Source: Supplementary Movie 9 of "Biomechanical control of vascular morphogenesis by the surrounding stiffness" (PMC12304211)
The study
The authors grow human umbilical vein endothelial cells (HUVECs) in a microfluidic device, where they sprout as branches into a fibrin-collagen gel. They film branch growth, the movement of the endothelial cell at the tip and the lumen, and test how physical conditions around and inside the branch affect them.

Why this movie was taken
It is the control for an experiment in which extra hydrostatic pressure (about 40 Pa) is applied inside the branches for 3 h and then released. Here the same procedures were done but no pressure was added or released, so on-screen labels such as "Control (No pres.)" and "Control (Release)" only mark the matching periods. Single panel, transmitted-light (DIC) time-lapse, no fluorescent marker. The red line is the track of the tip endothelial cell, followed by its nucleus. The printed clock runs from -185 to 355 min, apparently one image every 5 min; many file frames are repeats. No scale bar is visible in the frames checked.

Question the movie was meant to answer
How do the tip cell and its branch behave over the matching periods when no extra pressure is applied?

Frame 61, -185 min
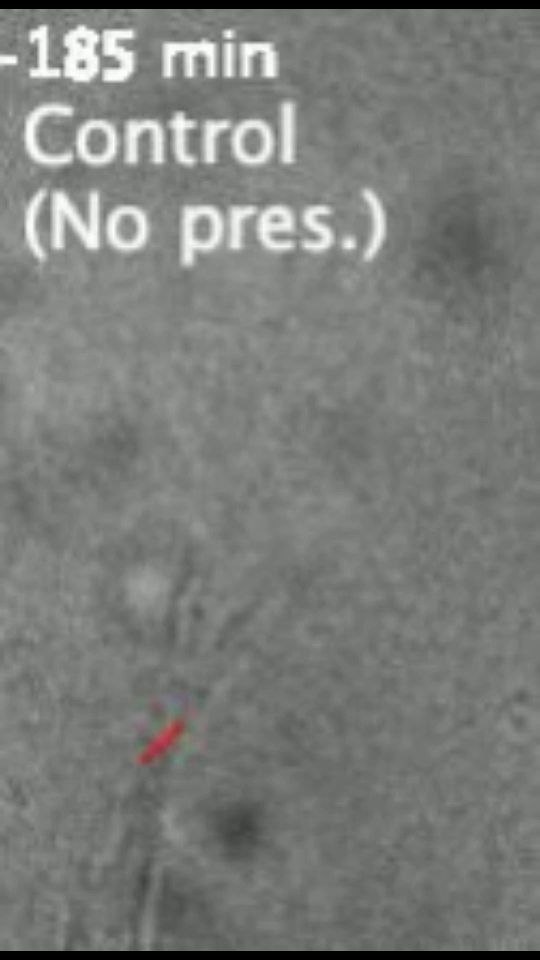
This is an angiogenic sprout: HUVECs leaving a parent endothelial layer as a multicellular branch that invades a fibrin-collagen gel. At its front, a tip cell extends actin-rich protrusions, grips matrix fibres through integrins, pulls, and clears a path with proteases. The cells behind stay joined by VE-cadherin junctions, supply the branch with length, and enclose a lumen. From other work, endothelial cells in such branches also migrate forward and back and can swap the tip position, so the tip cell's progress and the branch's elongation need not match. Fluid pressure in the lumen pushes on the wall and stretches these cells, which could alter their polarity and motility. The wider experiment tests that with about 40 Pa; this branch gets the same handling without it, giving its baseline behaviour.

At -185 min the branch is already established and pointed into open gel. Its paired, nearly parallel edges narrow toward the tip cell, which sends thin processes ahead in at least two directions, probably probing the matrix before committing to one. The gel farther ahead shows no clear cell. The tip-nucleus track is only a short dash, so speed and persistence cannot yet be judged, and the lumen's forward limit is not resolved in DIC here.

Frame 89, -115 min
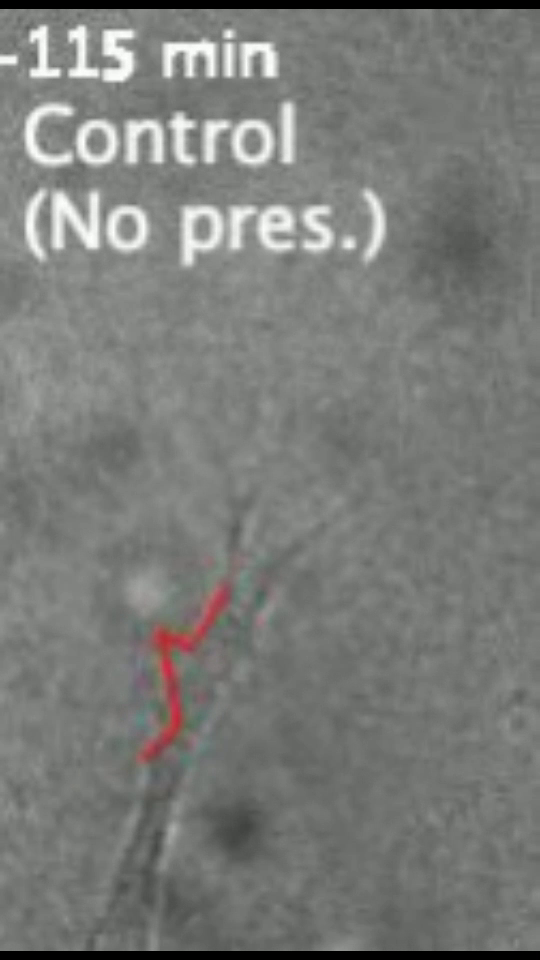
The tip cell is migrating forward along a zigzag, and the branch front lengthens with it. Its nucleus is tracked only every 15 min, so pauses between points cannot be read as behaviour. By -170 min it had made the longest single displacement so far, toward the processes on one side of the fork. It had shifted sideways and slightly back by -155 min, then advanced toward the other arm at both -140 and -125 min. The first-side processes were no longer evident by -170 min, while the other arm thickened into a dark hook by -160 min and then extended a new fork into the gel from about -145 min. On this second heading the process came first and the nucleus followed. The cell probably released weaker adhesions and pulled its nucleus by actomyosin contraction toward better-anchored protrusions, although the nucleus is faint in DIC, so individual turns may include tracking error.

Behind it the branch stays continuous and its edges look straighter, consistent with follower cells keeping pace or with the tip stretching the shaft. So the earlier fork was probing, and the new one shows that steering continues. No pressure was added, so this zigzag advance is baseline behaviour.

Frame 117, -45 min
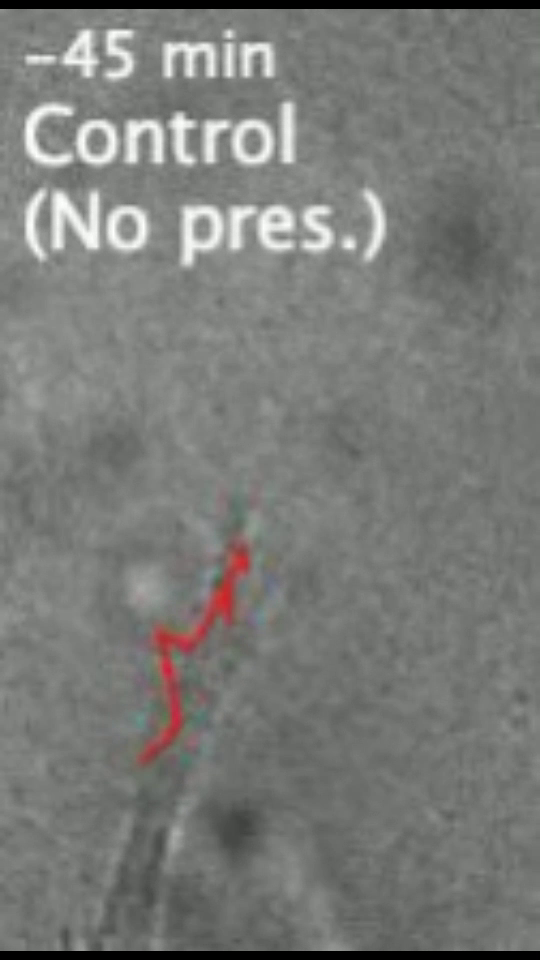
The tip cell has slowed sharply after settling one steering choice and then losing most of its new leading process. At -110 min the nucleus had slipped back toward the base of the fork while the outer arm was still extended. That arm was shorter by -100 min and gone by -95 min, and the nucleus had moved forward again behind the surviving arm, which lengthened and curved at its end. Probably the outer arm's adhesions failed, leaving traction on one side.

The nucleus gained some ground by -80 min and very little by -65 min, although the curved process still reached ahead. The process was as clear at -60 min, faded by -55 min and was only a stub from -50 min, when the nucleus had stepped slightly back. So a protrusion alone does not ensure advance; weak anchorage or a shift from Rac-driven extension to Rho-driven contraction could explain the stall, though focus drift may hide thin processes.

The shaft behind stays continuous, so the branch pauses rather than regresses. Without added pressure, such pauses are also baseline behaviour.

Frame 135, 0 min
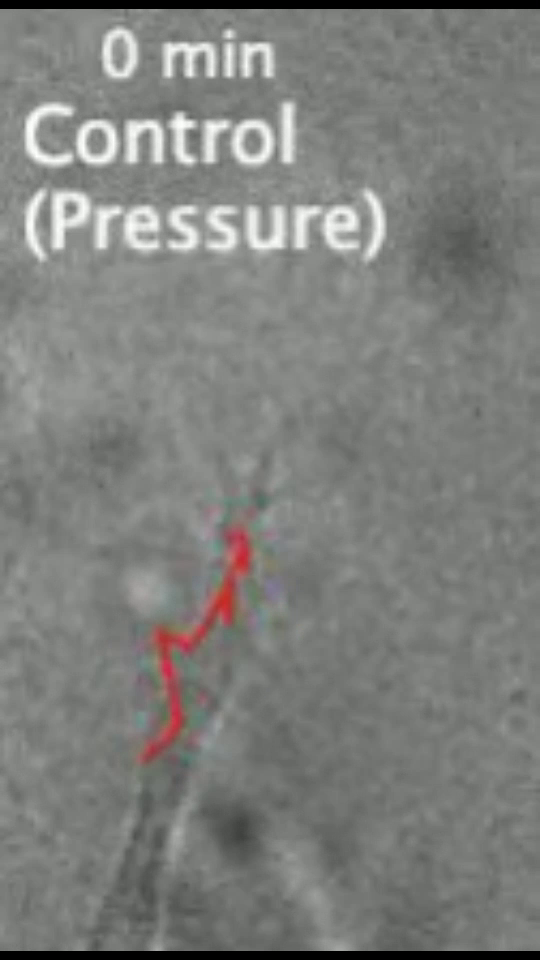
The tip cell is still protruding and probing while its body stays nearly parked. From the stub at -45 min, it put out a dark, thin process on one side by -40 min and a fainter one on the other side by -35 min; neither was evident at -30 min. The second side carried a process again by -20 min, which was darker at -15 min and longer at -10 min. By 0 min a second, fainter process beside it makes a fork again. Over this time the nucleus made only a small forward step, by -35 min, and then drifted slightly sideways and back at -20 and -5 min.

This weakens the idea of a lasting switch from protrusion to contraction: actin-driven extension restarts within minutes. More likely, new adhesions do not mature enough to bear the pull needed to move the nucleus, or dense matrix ahead resists it, but DIC cannot separate these.

The shaft remains continuous, with no clear elongation or regression. Although the label now reads "Pressure", none is applied, so the tip enters the matching period nearly stationary but still exploring.

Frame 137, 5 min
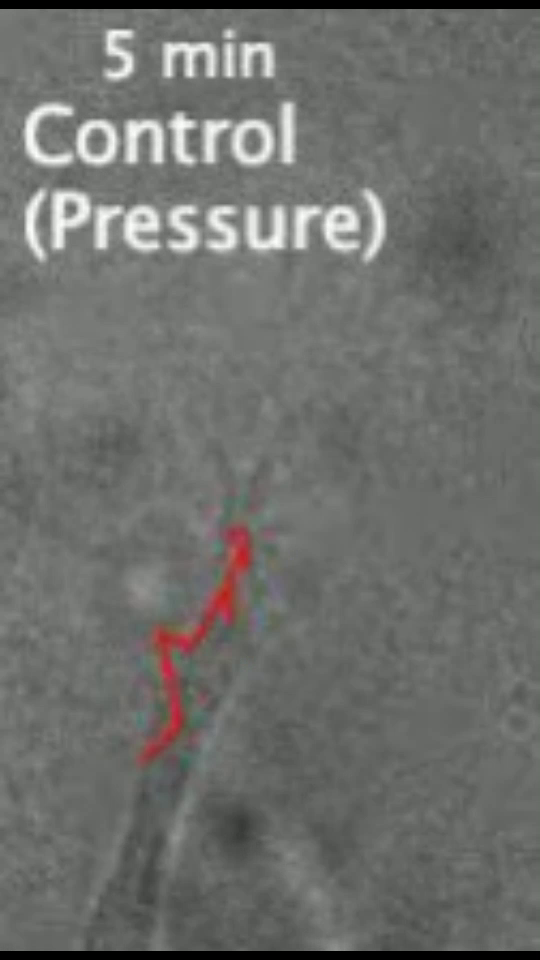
The tip cell keeps its forked protrusions and shows no sign of converting them into movement. Its nucleus is followed only every 15 min and has no new position between -5 and 10 min, so a small shift cannot be excluded. Both processes still reach into the gel, and the shorter one now looks about as long as its neighbour, perhaps from continued actin assembly, although the whole image dimmed between frames and such a small gain in a faint process is uncertain.

With similar arms on either side, the cell may be pulling on the matrix in two directions without a clear winner, which would fit the nucleus's small net movement since -35 min, but traction is not measured here.

The branch behind neither lengthens nor retracts, and its walls show no clear bulging. That is expected, since no pressure was added. The start of the matching period therefore brought no abrupt change in the shape of tip or shaft, although 5 min is too short to rule out a slower effect of handling.

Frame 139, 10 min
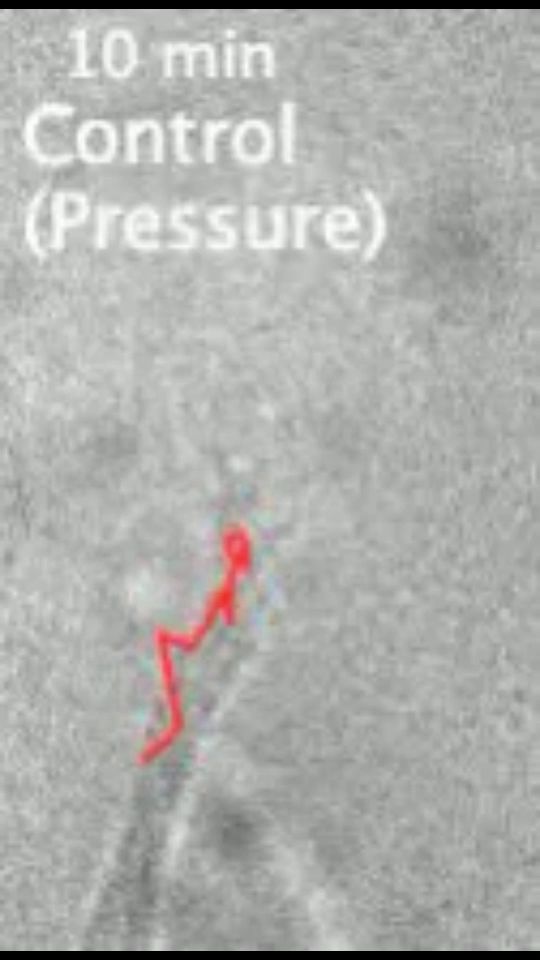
The tip cell remains parked: since its previous tracked position at -5 min its nucleus has shifted only slightly sideways and back, so the track curls into a small knot instead of extending. That looks like jitter about a fixed point, as expected if opposing pulls on the matrix roughly balance or if adhesions are too weak to move the cell body, and it is small enough to include tracking error.

The forked processes are no longer distinct arms; a faint dark remnant on one side and bright spots lie ahead of the nucleus. Retraction is possible, since this cell has lost protrusions within 5 to 10 min before, but the whole image brightened and the shaft's edges blurred too, so a focus or illumination change could hide thin processes. I would not call it a collapse unless they stay absent once the image sharpens.

The branch behind stays continuous, with no clear widening, elongation or retraction, so ten minutes into the no-pressure period the baseline pause simply continues.

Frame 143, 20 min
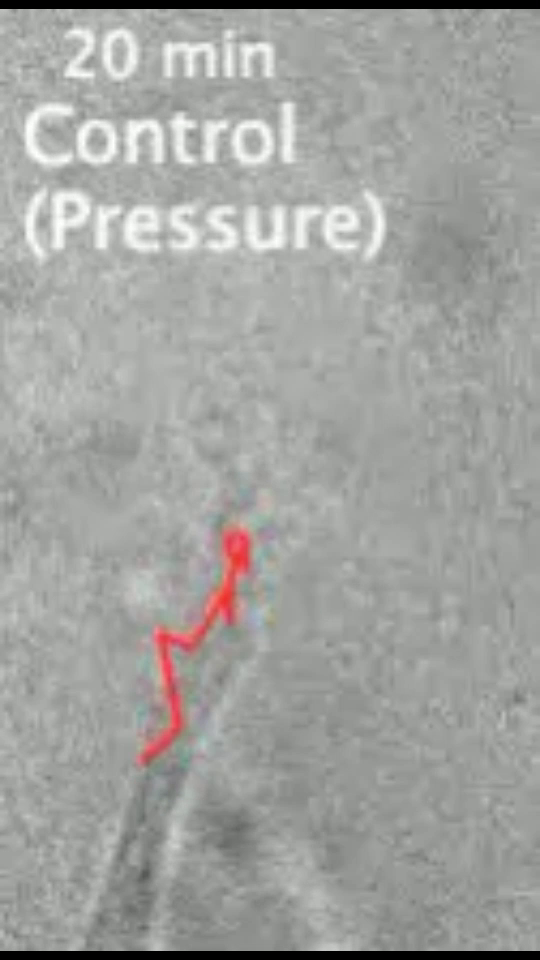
The tip cell shows no sign of leaving its pause, although its nucleus has no newer tracked position than 10 min, so this interval cannot show by itself that it stayed still. Between its last small forward step by -35 min and the 10 min position it gained no ground over about 45 min, so this is a sustained pause rather than a brief hesitation between steps.

The shaft's edges are somewhat clearer by 20 min, yet the two long processes have not reappeared as distinct arms; only faint, mottled texture lies just ahead of the nucleus. That modestly favours partial retraction over simple blurring, although fine detail in the gel is also smoothed here, so thin processes could still be hidden. If they did retract, the cell has probably lost its forward grip while adhesions around its body and junctions to its followers hold it in place.

The branch behind neither lengthens nor pulls back, and its width shows no clear change, so its no-pressure baseline remains steady.

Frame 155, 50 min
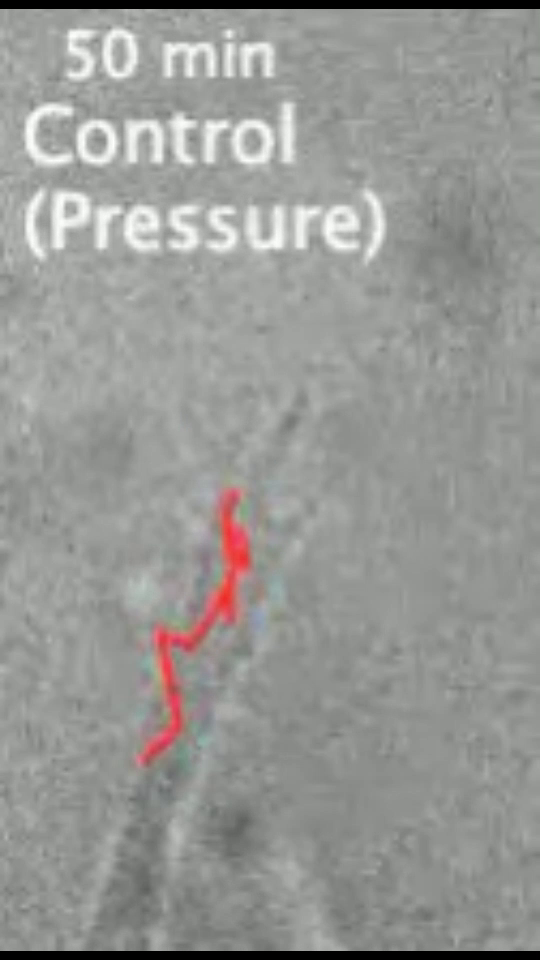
The tip cell has ended its long pause and is moving forward again, still without added pressure. Its nucleus had stepped clearly ahead by 25 min and stepped again by 40 min, the next tracked position. Meanwhile, short processes reappeared ahead of it by 25 min, and from 35 min a slender process on one side became the dominant one, reaching farther into the gel by 45 to 50 min.

Process and nucleus therefore advanced in the same window, but a nuclear position every 15 min cannot show which came first. One better-anchored arm probably broke the balance of pulls, letting actomyosin draw the nucleus forward; traction from shorter or unseen processes may have started it. The processes' quick return makes it possible that blur, rather than retraction, hid them at 20 min.

The branch stays continuous behind, and its outline can now be followed farther toward the tip, consistent with modest elongation. Its proximal shaft also looks slightly broader than at 0 min. Clearer focus could contribute to both, and with no added load any broadening would belong to the branch's own growth.

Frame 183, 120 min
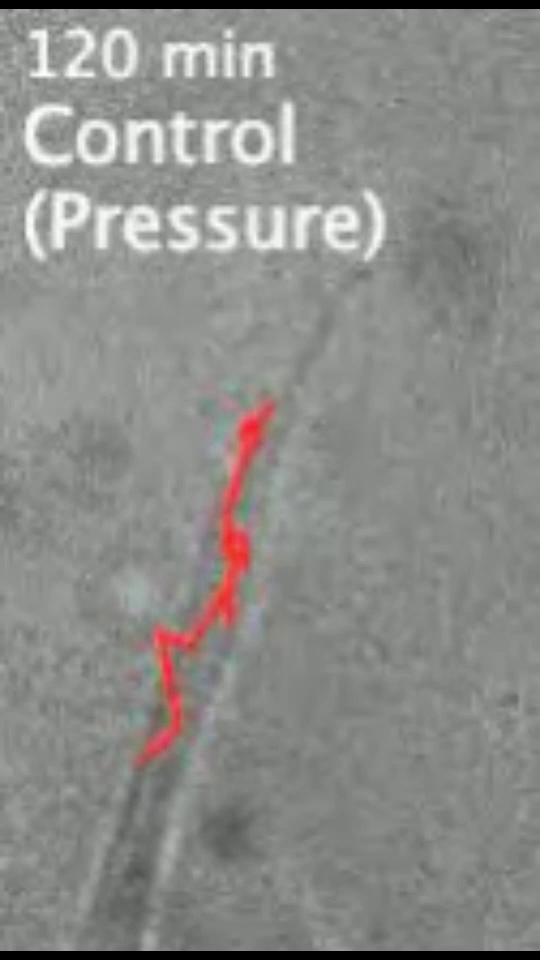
The tip cell is now advancing in earnest, and the branch lengthens with it without added pressure. Its nucleus made most of its gain by the 55 and 70 min positions, following the dominant arm. A side process visible at 60 min was gone by 65 min; by 70 min the long arm had also shortened to a small fork just ahead of the nucleus. Contraction against that arm probably drew the cell body up.

The cell then tried another heading: a slender process on the other side of the fork was clear from 75 to 95 min, yet the nucleus gained little by 85 min and had slipped back a little by 100 min. This process was reduced to a dark stub by 100 min, and by 105 min only a stub on the original side remained. By 115 min the nucleus had stepped toward that side, where a long, thin process was faint at 115 min and clear at 120 min. Repeated success on this side may reflect better anchorage or aligned matrix fibres.

The branch's walls now run straighter and reach alongside the new nuclear position, so followers are probably keeping pace. This strengthens the case for real elongation, but the lumen's front remains unresolved.

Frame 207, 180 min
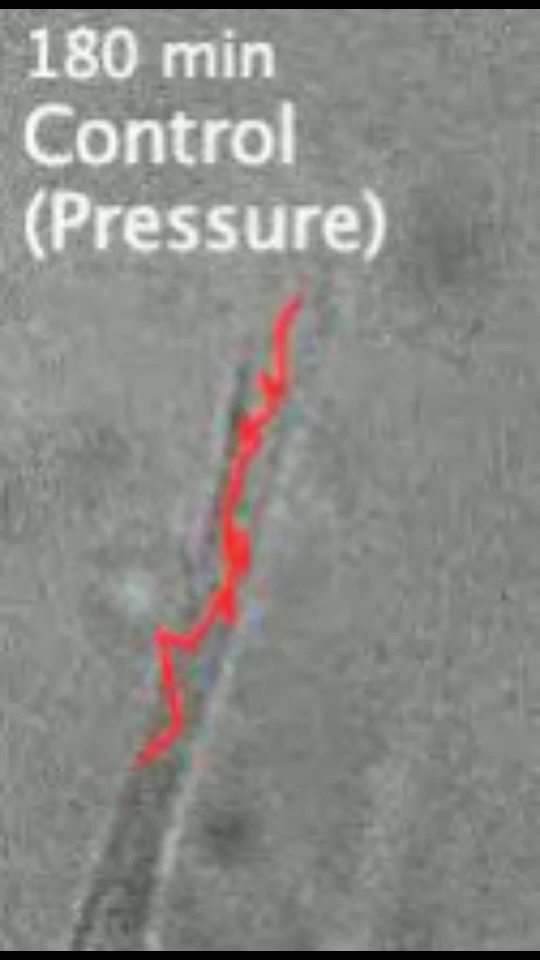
The tip cell is advancing again, with one large gain, and the branch is elongating behind it, still without added pressure. Its nucleus had stepped forward by 130 min and shifted sideways by 145 min, toward the side that had carried the long process. It then made its largest gain of this interval by 160 min and a smaller one by 175 min.

The long process faded by 130 min, and by 135 to 145 min only an isolated dark remnant lay near its former end. At 155 min faint, short processes could be made out on both sides of the nucleus, before the big gain was recorded. Contraction of the long arm may have drawn the body up, as around 70 min, but the delay makes it at least as likely that the cell retracted that arm and moved on newer, poorly resolved protrusions.

By 170 to 180 min, both branch walls can be followed farther forward, with one edge now distinct beside an earlier nuclear position. Followers are therefore probably extending the shaft rather than leaving the tip cell to escape, though its lumen remains unresolved. Over the whole matching period, an initially parked tip cell recovered by itself, so later acceleration alone need not indicate a pressure response.

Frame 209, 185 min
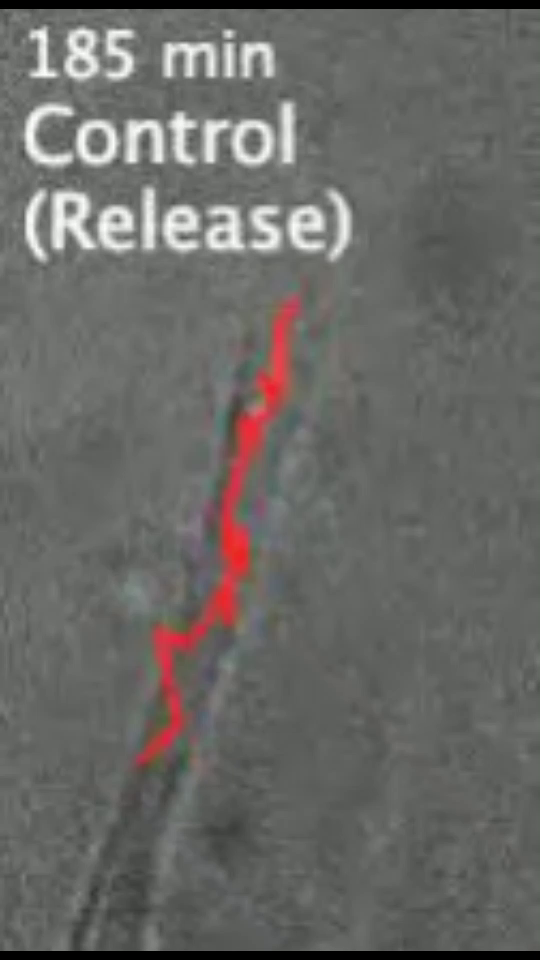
The tip and branch show no abrupt response to the sham release. The nucleus has no tracked position newer than 175 min, so whether it moved across the switch itself cannot yet be judged. No distinct leading process can be followed beyond it, but the image dimmed abruptly, as it did at 5 min, so thin protrusions could be hidden.

The branch behind stays continuous, with no clear narrowing or retraction. In a pressurised branch, a stretched wall might recoil elastically when pressure drops; here there is no added load to remove, so stable walls are expected. One wall looks fainter and the inner line near the base darker, which fits the optical change better than remodelling. The tip thus enters this period farther forward and recently mobile, unlike its parked state at 0 min.

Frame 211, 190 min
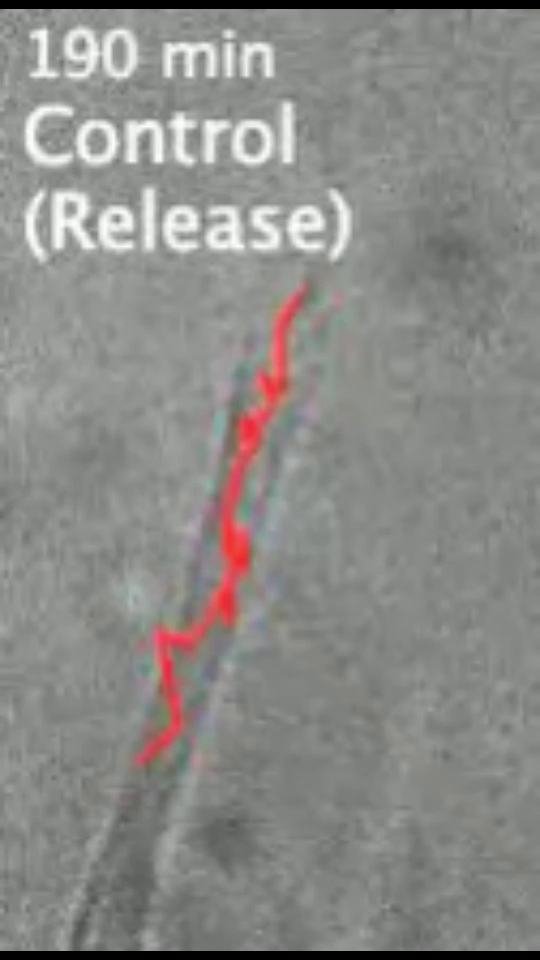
The tip cell is still moving forward. Its nucleus has made a short step since its last tracked position at 175 min, veering slightly toward the side where the long process lay at 120 min. That 15-min window straddles the sham release, so the step may have come just before or just after it. It is small, but it continues the recent heading instead of curling into a knot as during the long pause. Adhesions ahead are therefore probably bearing enough load for actomyosin to keep pulling the cell body forward, although no leading process can be resolved to show where it grips.

Both branch walls can again be followed alongside the recent track, and the inner line near the base is less dark now that the image has brightened. This supports the view that the changes at 185 min were optical rather than remodelling. The shaft keeps about the same width and shows no recoil, as expected with no pressure to release. The sham release has not sent the tip backward, though slowing or a later handling effect cannot yet be excluded.

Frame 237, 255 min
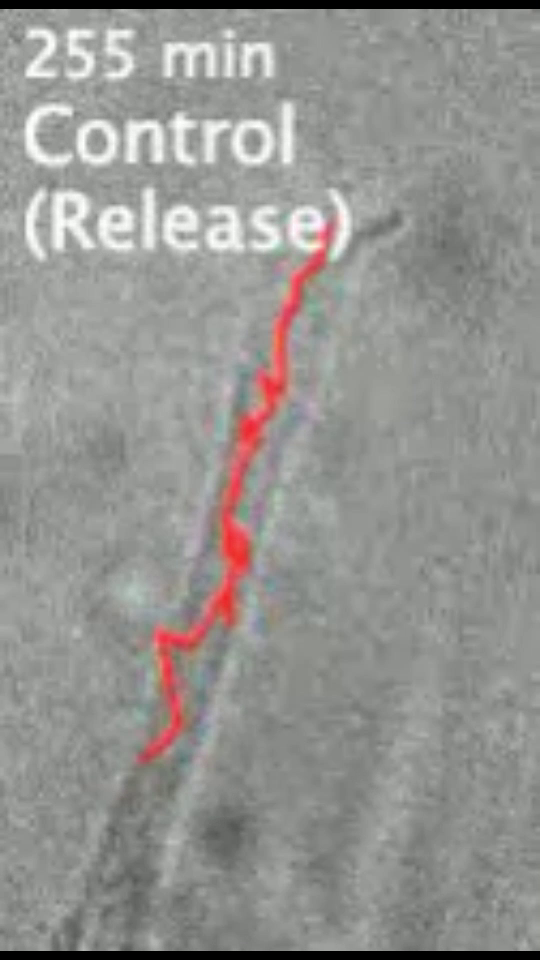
The tip cell keeps creeping forward through the first hour of the sham release and then extends a clear leading process. Its nucleus edged forward and slightly sideways by 205 min, gained small steps by 220 and 235 min, and made a larger one by 250 min. This is slower than around 160 min but is not a full pause. A dark, slender process came into view ahead at about 240 min, was distinct at 245 min and more extended by 255 min, angling sideways into the gel.

The process appeared between the last two nuclear positions, so new anchorage may have helped actomyosin make the larger step, but the label hides part of the tip. The process bends away from the latest nuclear step, so it may also be the start of a turn.

One wall can now be traced nearly to the process, consistent with continued elongation. The shaft shows no narrowing or recoil; its proximal part instead broadened by about a tenth, from lumen growth or more cells entering, which DIC cannot separate. Slower nuclear progress could be normal variation or a mild handling effect, but forward movement continues without pressure.

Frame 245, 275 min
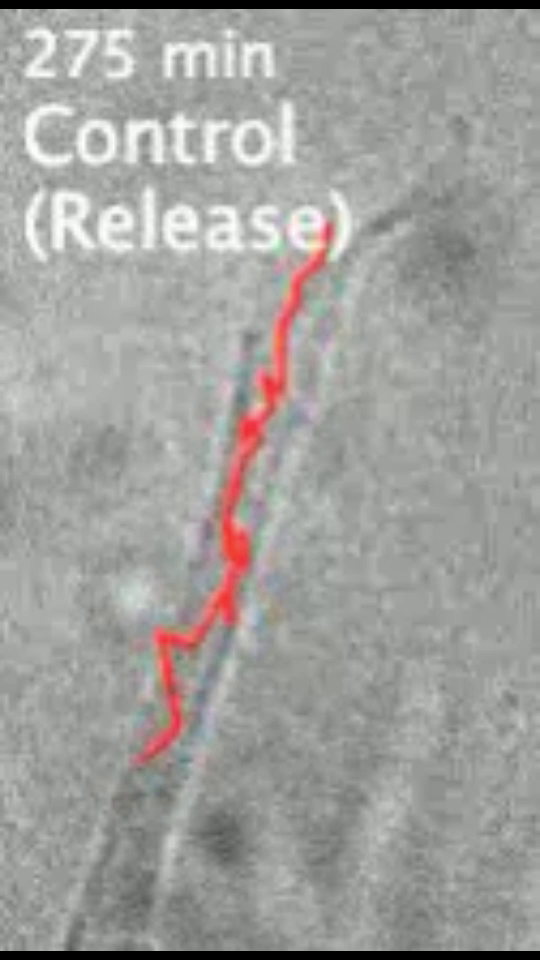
The tip cell is extending its leading process while its cell body waits: the nucleus had not moved measurably between its 250 and 265 min positions, the latest available, but the process ahead lengthened. By 260 to 265 min a fainter extension continued beyond the dark, slender segment, angling forward as well as sideways into the gel. At 270 min this far part was harder to follow, and by 275 min the process was again traceable beyond its 255 min end, so brief retraction or simply fading contrast are both possible.

This is probably the reach phase of the cycle, with actin assembly pushing the process out before its adhesions can bear enough pull to move the nucleus. The lengthening process supports a turn toward that side, but the nucleus is not yet known to have followed.

One branch wall now runs clearly into the base of the process, and the opposite wall is traceable slightly farther forward. The shaft therefore remains well connected to its tip and shows no narrowing or recoil, although sharper contrast may explain the apparent wall gain.

